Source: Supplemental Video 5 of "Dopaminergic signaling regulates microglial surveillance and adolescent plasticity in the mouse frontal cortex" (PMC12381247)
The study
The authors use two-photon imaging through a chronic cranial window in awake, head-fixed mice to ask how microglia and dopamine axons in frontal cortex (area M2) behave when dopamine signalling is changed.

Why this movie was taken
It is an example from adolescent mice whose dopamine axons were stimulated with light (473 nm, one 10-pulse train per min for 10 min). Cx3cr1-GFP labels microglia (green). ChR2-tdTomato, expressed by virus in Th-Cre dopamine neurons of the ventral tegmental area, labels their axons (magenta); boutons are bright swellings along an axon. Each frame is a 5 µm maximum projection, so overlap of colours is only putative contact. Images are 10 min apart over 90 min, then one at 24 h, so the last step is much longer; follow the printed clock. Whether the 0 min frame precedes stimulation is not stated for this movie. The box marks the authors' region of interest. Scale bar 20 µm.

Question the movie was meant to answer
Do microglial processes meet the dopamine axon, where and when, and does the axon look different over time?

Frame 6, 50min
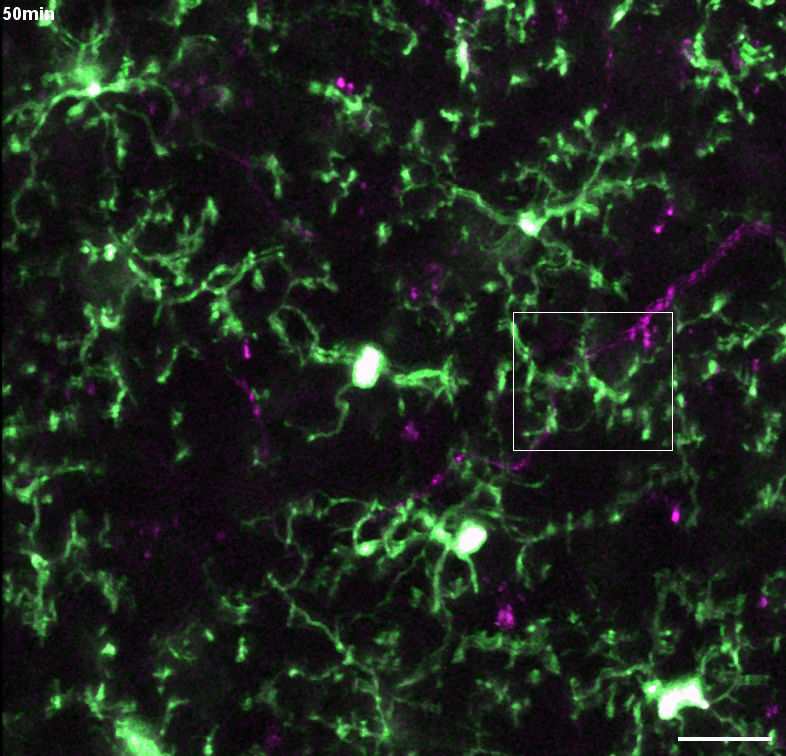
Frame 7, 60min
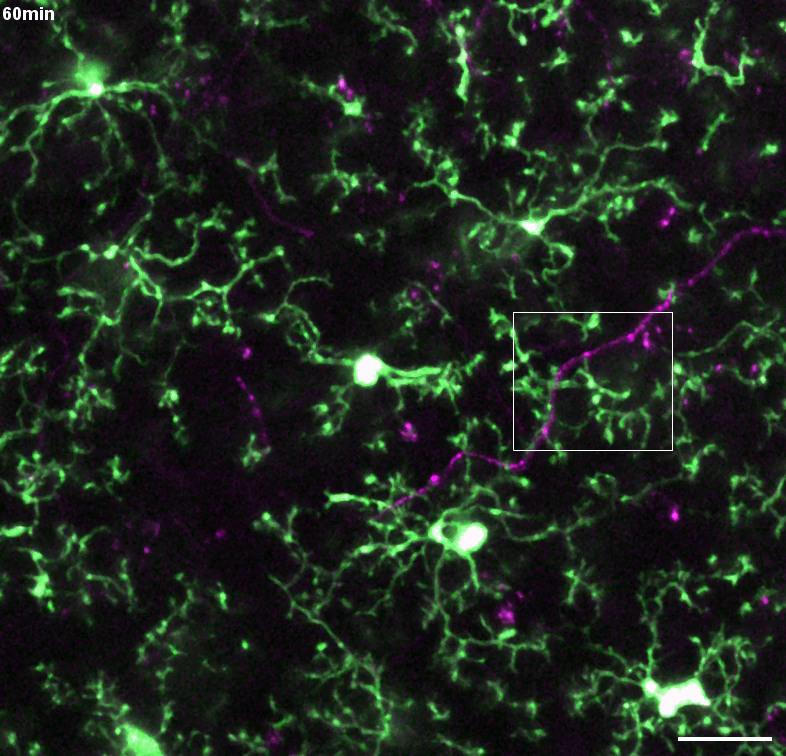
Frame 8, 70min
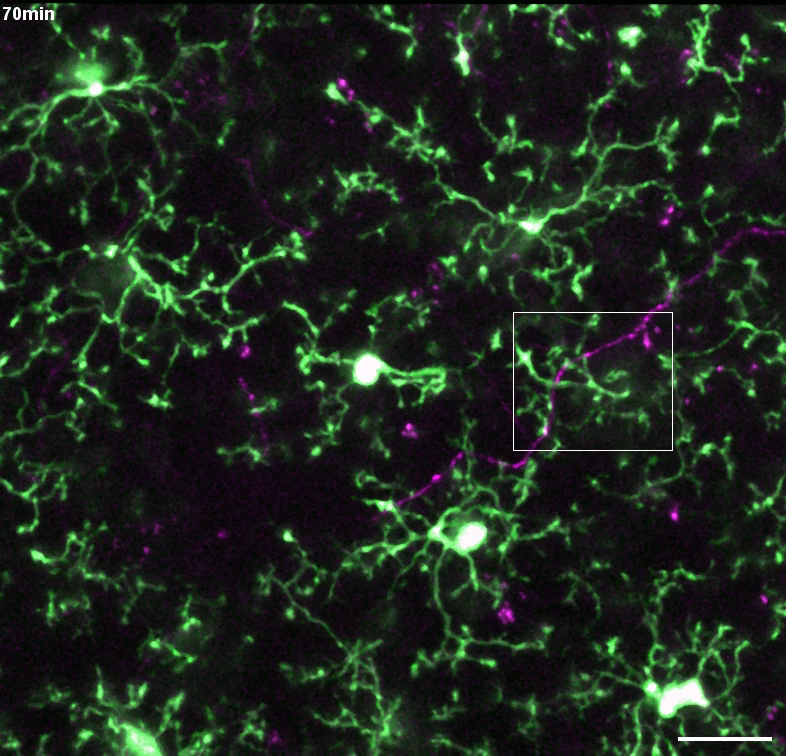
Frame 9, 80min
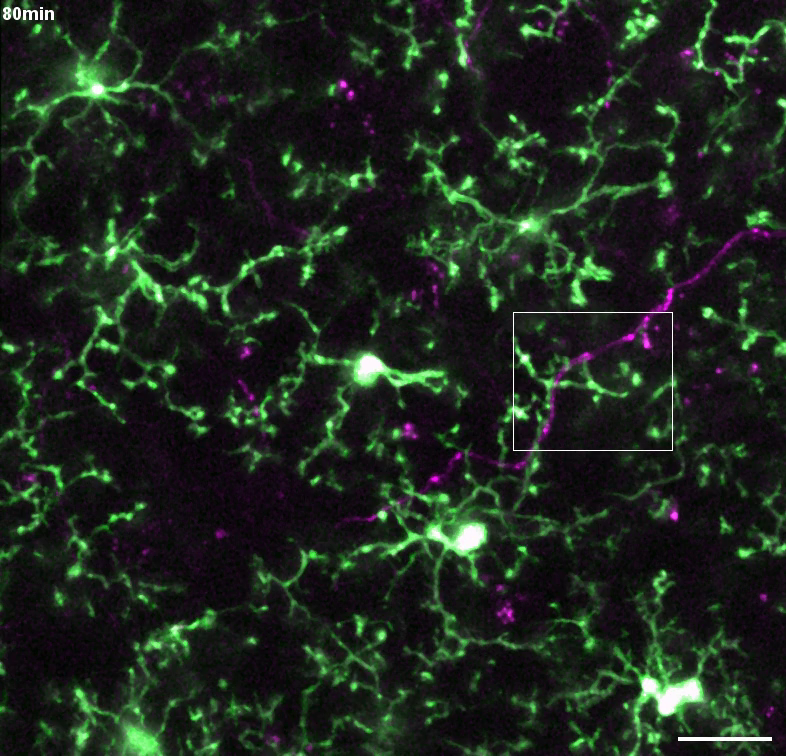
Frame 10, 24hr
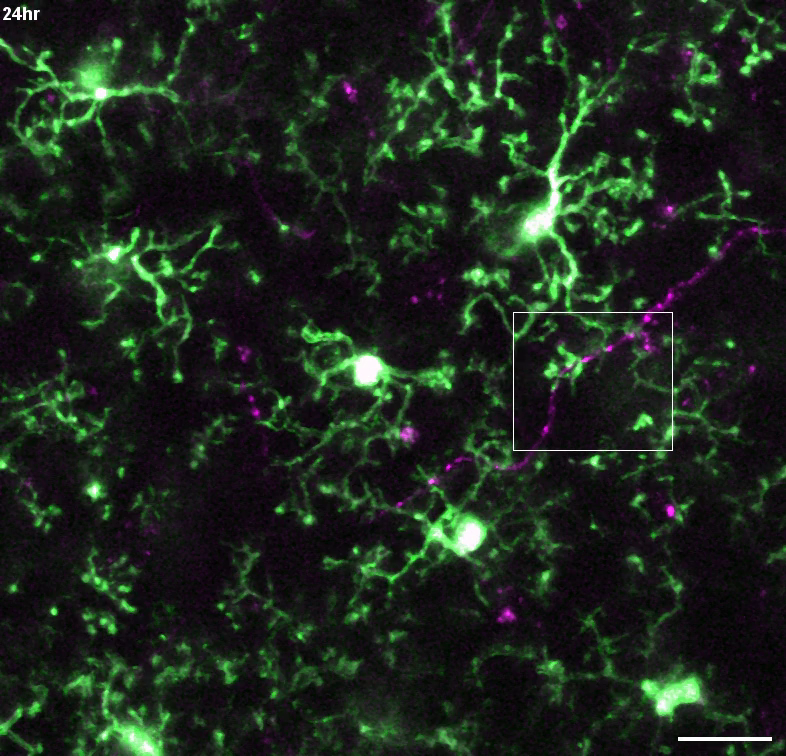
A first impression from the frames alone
A bead appears between two stable beads by 24 h, on shaft that microglia had overlapped nearby. Seen: at 24 h a distinct tdTomato swelling sits about 5 µm from each of two beads that had kept their places since 0 min. The shaft there carried no distinct bead in earlier frames, including the sharp ones at 60-80 min. A microglial tip lies within about 1 µm at 24 h, and a fragment overlapped the axon about 3 µm away at 40 min. The two old beads serve as an internal focus control. Inference: this is a gained bouton, possibly at shaft that microglia had sampled. A shifted varicosity or a travelling cargo swelling also fits, and n is one.

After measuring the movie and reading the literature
New dopamine-axon bead at 24 hours: already published
One new swelling does appear on the dopamine axon between 80 minutes and 24 hours, but the authors very probably mark this same swelling as a newly formed bouton in their Figure 3a, and the movie cannot show that microglia caused it.

What cannot be tested comes first. This is one bead, on one axon, seen in one frame. There is no later image, no z-stack and no presynaptic marker, and the two other movies opened show no axons. Persistence, release function and cause are untested.

Dopamine axons carry bead-like boutons that can be gained or lost within a day. The first reader noticed one such gain, and it is really in the pixels. Between two beads about 11 µm apart, the shaft is plain through 80 min; at 24 h a compact swelling sits midway. Its brightness relative to nearby shaft is 0.91-1.66 in 9 of 9 earlier frames and 4.12 at 24 h, and the raw red channel agrees. A blind peak search finds nothing of ratio 2.0 or more between the two beads in 0 to 80 min (0 of 9), and one peak at 24 h. Blurring and registration do not explain it.

Some measurements count against certainty. The same search finds three single-frame peaks elsewhere on the axon in frames 1-9, one near the drawn box line, and misses the upstream neighbour at the 2.5-fold cut-off in 3 of 10 frames. Contrast is high at 24 h. I put a real morphological gain at about 80%.

It is also already published. Figure 3a shows this axon, with an arrowhead hollow at 0, 10 and 40 min and solid only at 24 h. The bead maps 1.3 µm from that tip, against 4.6 µm from the other. The text describes boutons first detected at 24 h whose timing relative to contact could not be determined.

The microglial idea fares worse. A process lies about 1 µm away at 24 h and a fragment overlapped the axon nearby at 40 min, as the reader said. But on-axis overlap with the site occurred in 0 of 9 early frames, against a shaft median of 3-5, with only a marginal signal at 40 min in a wider window. The paper reports contact with all new boutons, but also with all lost boutons and 85% of stable ones after stimulation. About 22.7 h were not imaged, so this bead neither supports nor refutes the paper's rule.

One caution: the downstream neighbour looks present at 0 min here, whereas an arrowhead in Figure 3a appears to call it new at 10 min. The mapping is off by 2.8 µm, so this is not a finding.

Day-scale turnover of catecholaminergic boutons and activity-induced mesofrontal boutons were already known. This is a correctly spotted event, but it is the authors' own example.

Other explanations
1. Focus or projection-plane change reveals an old bead: about 8%. For: 5 µm projections, variable focus, high contrast in frame 10. Against: sharp frames 7-9 give 0.91-1.14, and frame 10 blurred by 3 px still shows the bead (2.58; 1.98 at 4 px).
2. Redistributed material or a mobile swelling caught at 24 h: about 10%. For: one time point; the upstream bead is dimmer than at 80 min (131 versus 206), though it ranged 103-206 earlier. Against: both neighbours keep their places; no peak of 2.0 or more between them in 9 of 9 earlier frames.
3. Bleed-through or a crossing fibre: about 2%. For: a microglial tip lies nearby at 24 h. Against: raw red and unmixed agree (3.66, 4.12); no crossing fibre seen.
4. Turnover unrelated to stimulation: a rival for the cause, not for the gain. Not excluded for one bead: the paper has 11 new boutons without stimulation, and PMC5810039 finds high 24 h turnover.
5. Microglial instruction: see best explanation; untestable and not favoured here.

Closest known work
PMC12381247 (source, opened): very probably this same bead, marked as new at 24 h. Nothing is left as new in the bead itself.
PMC5810039 (opened in passages): gain and loss of catecholaminergic boutons over 24 h in mouse cortex in vivo, by peak/shaft ratio. Differs: no microglia or optogenetics.
PMC10575630 (opened in passages): same group; cites earlier work that one optogenetic session or 2 h wheel running induces mesofrontal boutons in adolescents. Differs: no microglia.
PMC5007295 (opened in passages): microglial contact precedes dendritic filopodia at P8-10, compared with non-contact points. Differs: dendrites.
PMC7470825 (opened in passages): photodamage raises microglial contact and bouton and spine turnover. Differs: injury.
PMC5675596 (abstract only): bouton-change detection checked by electron microscopy.

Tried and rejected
Blur, registration, raw-versus-unmixed red and shaft-noise tests do not explain the bead. A blind whole-trace peak search supports it locally but shows that single-frame peaks occur elsewhere on the axon. The contact-specificity test went against the reader's 'sampled shaft' idea: the site is among the least overlapped shaft, and 92% of shaft came within 1 µm of a process at some time. Supplemental Videos 3 and 4 lack axons. Searches found no closer case than the source.

